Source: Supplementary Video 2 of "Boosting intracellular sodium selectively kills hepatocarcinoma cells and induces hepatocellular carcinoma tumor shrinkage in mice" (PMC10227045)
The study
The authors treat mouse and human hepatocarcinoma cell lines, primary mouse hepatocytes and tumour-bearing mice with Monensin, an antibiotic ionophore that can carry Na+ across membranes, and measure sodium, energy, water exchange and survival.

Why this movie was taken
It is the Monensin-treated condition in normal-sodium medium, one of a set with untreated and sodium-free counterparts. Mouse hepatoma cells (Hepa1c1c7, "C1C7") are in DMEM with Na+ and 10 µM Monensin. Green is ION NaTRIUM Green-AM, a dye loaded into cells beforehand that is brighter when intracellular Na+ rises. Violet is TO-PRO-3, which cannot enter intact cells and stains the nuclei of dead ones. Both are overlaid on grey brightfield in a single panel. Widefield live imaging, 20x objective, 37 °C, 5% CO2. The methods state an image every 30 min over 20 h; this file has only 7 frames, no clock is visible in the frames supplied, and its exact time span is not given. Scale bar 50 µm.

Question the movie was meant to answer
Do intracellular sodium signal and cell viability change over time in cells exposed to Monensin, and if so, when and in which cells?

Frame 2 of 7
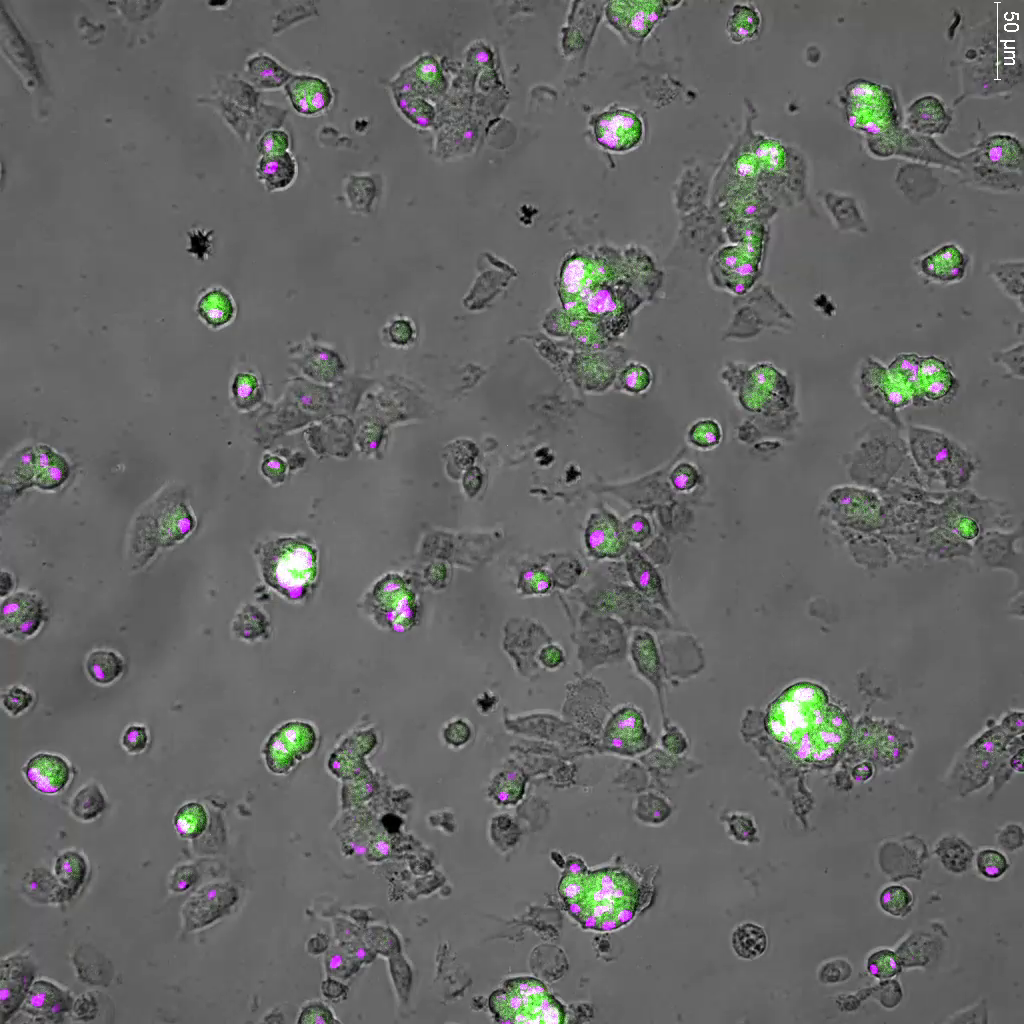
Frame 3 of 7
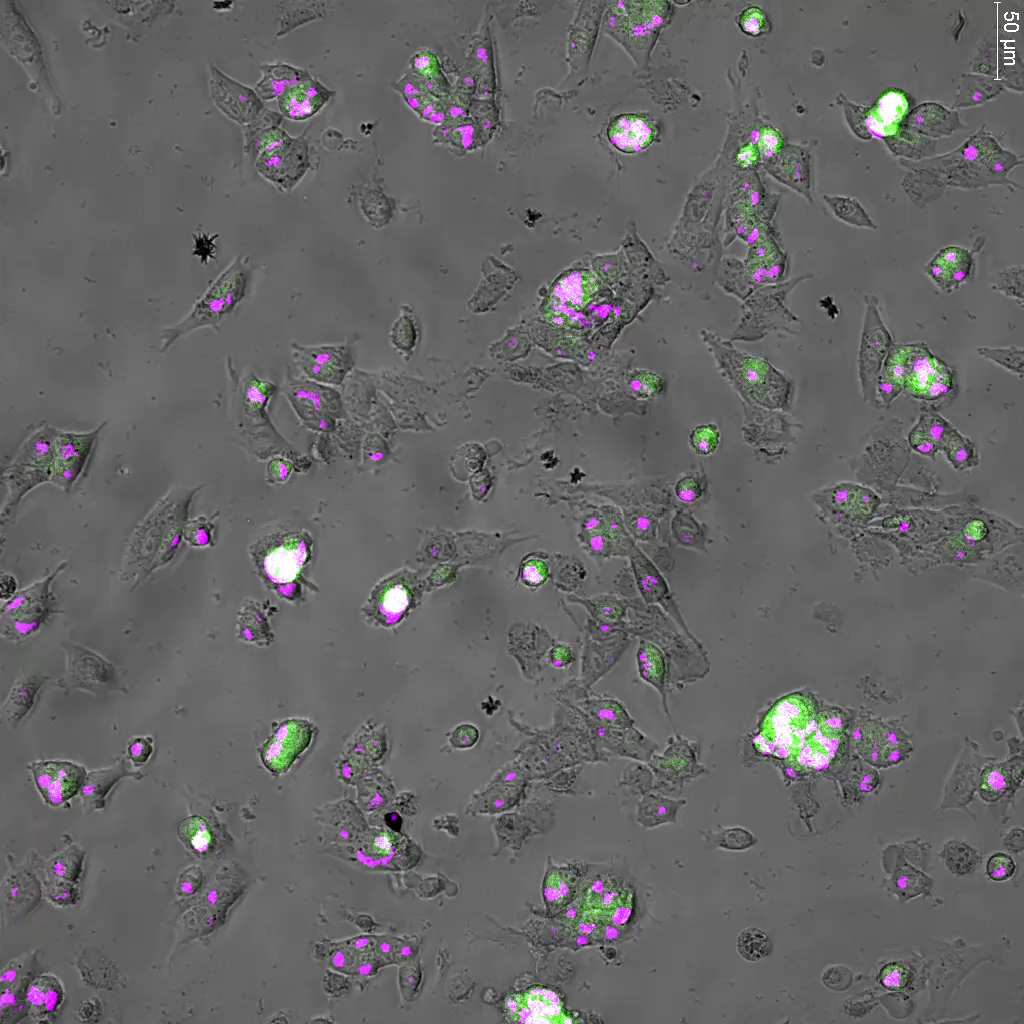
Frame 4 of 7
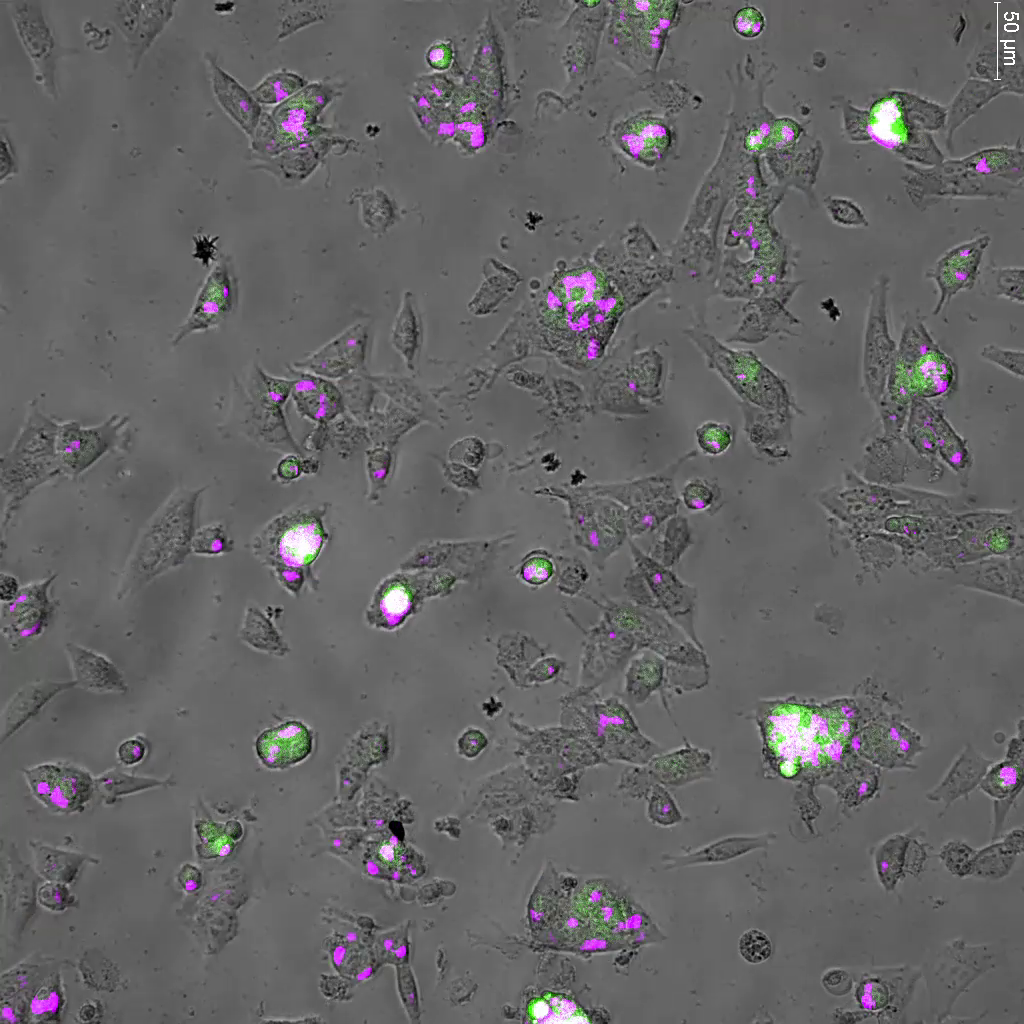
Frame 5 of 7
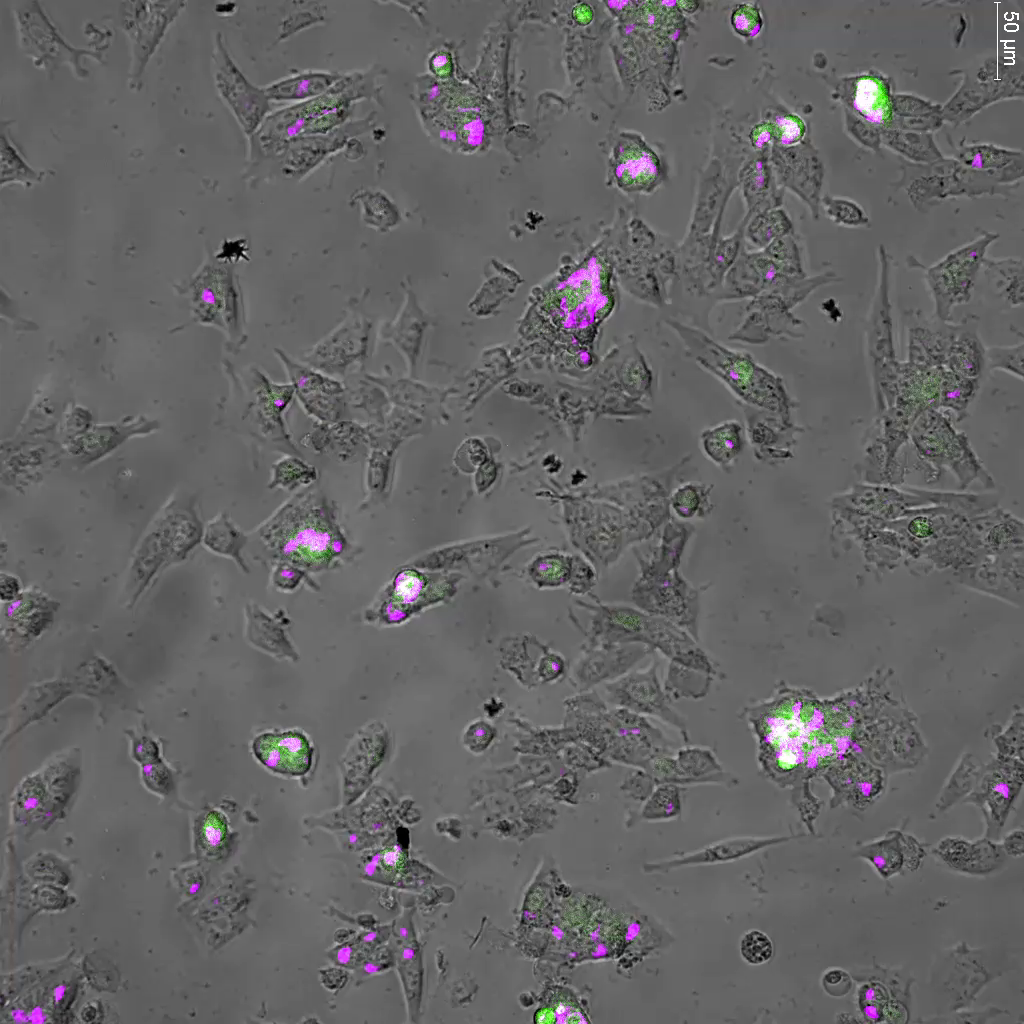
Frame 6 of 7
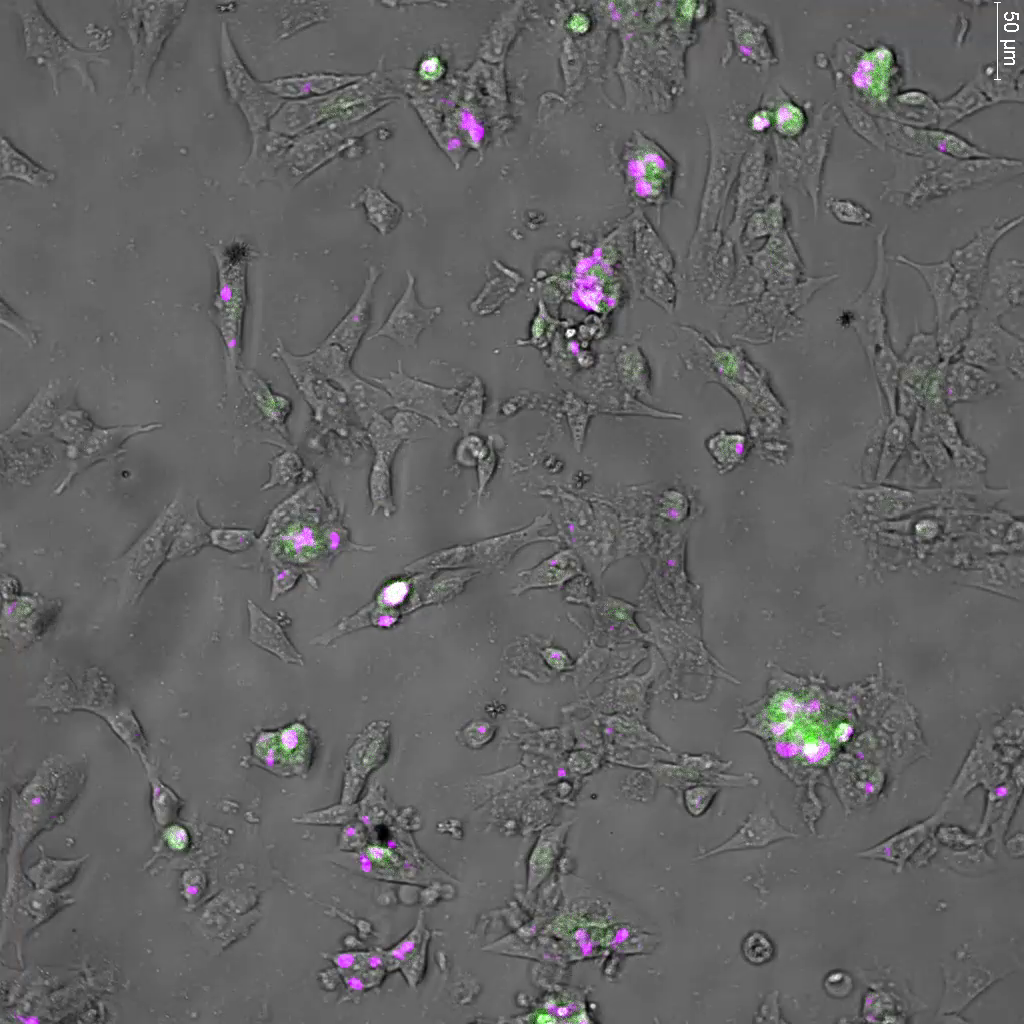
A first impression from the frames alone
Intensely double-bright bodies that look dying later dim and flatten. Seen: several compact bodies are bright in both sodium signal and TO-PRO-3 in frames 2-4. The right-hand cluster body is replaced by a broad spread cell or cells with small spots by frame 5, the larger left group dims and extends, and the upper-right body dims by frames 6-7. Known: high Na+ with an impermeant nuclear dye would usually be read as terminal injury. Inference: either stressed cells recover, or living cells emerge from a pile containing debris, or neighbours engulf or cover a dead cell. Recovery from an injury-like state under continued ionophore would be the most interesting of these.

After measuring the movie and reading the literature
Some dead-looking bright bodies fade as cells spread
In monensin-treated mouse liver cancer cells, 3 of 12 bodies bright for both sodium and a death dye give way to spread cells with little or no death dye, but the movie cannot tell whether the bright cell recovered or a living neighbour covered or cleared it, and untreated cells also lose weak death-dye spots as they spread.

The test that would settle this, following one marked cell in depth, cannot be run on seven flat overlay frames. The result is a confirmed observation with an undecided cause.

The three bodies named by the first reader do fade. In the right cluster, the area bright in both dyes falls from 204 to 1 µm² between frames 3 and 5; in the left group from 417 to 89 µm² in one step; in the upper-right body to zero by frame 7. These losses exceed the field-wide drop of about a quarter per channel between frames 4 and 5, and signal does not return when focus is restored at frame 7.

They are a minority. Of 12 doubly bright bodies at frame 3, three end as spread cells with little or no violet, eight keep violet, and one goes to the edge of view (by eye). An automatic count gave 9 of 12 losing double brightness, but it misses bodies that move and counts loss of green alone. The upper-right body itself keeps a violet patch.

What replaces them? In the left group a separate dim cell is already present and spreads while the bright mass breaks into pieces. The right cluster is several lobes, not one cell. This favours dead material covered, broken up or cleared among living cells, but engulfment is not shown.

Two events run against that reading. A cell-sized round body is doubly bright in frames 3-4, and a spread cell lies in its place by frames 6-7; a thin rim around the body may be a host cell, or the body may have recovered. A small isolated group also loses its violet spots and spreads with no corpse.

Controls narrow the claim. Weak violet groups disappear in 14 of 14 and 4 of 4 cases in untreated movies and 25 of 25 with monensin but no sodium, and untreated groups spread as they lose both dyes. Loss of weak violet with spreading therefore needs neither monensin nor sodium. The controls have no bodies as bright as those here, so clearing of those has no comparison.

The paper treats violet as death; I found no mention of fading or spreading in the passages and figures examined. Its bulk dye signal rises with monensin relative to control, while green in this movie falls. Clearance of dead neighbours is documented in other cell lines, and recovery after drug removal is too. I rate this as a probable example of known behaviour, with a small chance of recovery under the drug.

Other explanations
1. Recovery of a permeabilised cell (about 15%).
For: 2 candidates in this movie, the body at (532, 573) and the group at (950, 260); short-lived spots in Video 4, 21-27 blobs in frames 2-3 and none at frame 7.
Against: neither candidate is shown to be one cell throughout; 8 of 12 doubly bright bodies keep violet; weak violet is also lost without monensin in 14 of 14 and 4 of 4 groups.

2. Violet spots as dye in vesicles, or as fragments, not as dead nuclei (about 10% as the main account; a possible part of the best explanation for small spots).
For: about 6 µm size, several per body, disappearance.
Against: no organelle marker; does not explain large doubly bright bodies.

3. Detachment or movement out of focus (about 8% as the main cause).
For: the right cluster loses nearly all signal in one step.
Against: the left and upper-right bodies fade with pieces still visible.

4. Focus, bleaching or display alone (about 5%).
For: field-wide fading and the frame-6 focus change.
Against: bodies in one field differ in the same interval.

5. Reversed frame order (about 2%).
Against: violet is nearly absent in frame 1 of Videos 2 and 4 and then appears. Untreated movies start with some violet, so this test is not clean for them.

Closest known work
- PMC6695441, opened in part, nearest: 21 normal cell lines engulf necrotic cells of the same line, with cancer cells and hepatocytes cited. Same: adherent cells dealing with dead neighbours. Different: both cells labelled and engulfment scored, no monensin or sodium dye. Left as new: at most a hepatoma example under monensin, with engulfment unproven.
- PMC6170572, opened in part: review of recovery from late cell-death events, including liver cancer cells. Different: recovery after the inducer is washed out; here it stays.
- PMC11817484, opened in part: later monensin study with sodium and death dyes in breast cancer cells; passages read do not describe recovery.
- PMC9632905 and PMC9942801: abstracts only.

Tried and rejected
- Colour-pixel counts: first look only, since white saturation hides overlap.
- First upper-right window missed part of the moving body; replaced in a check.
- Fixed-window clearing count of 9 of 12: kept as a measurement but not used as the claim, because bodies leave their windows; the montage gives 3 of 12 clear.
- Double-bright count in Video 1: three weak detections, too close to threshold and brightfield brightness to serve as a control.
- Frame interval from mask overlap: discarded because the Video 5 mask fills most of the field.
- Searches on dye in vesicles and transient permeability found no matching monensin case.
- My earlier statement that no strongly stained body looked like a recovering cell was too strong; a check shows one candidate.

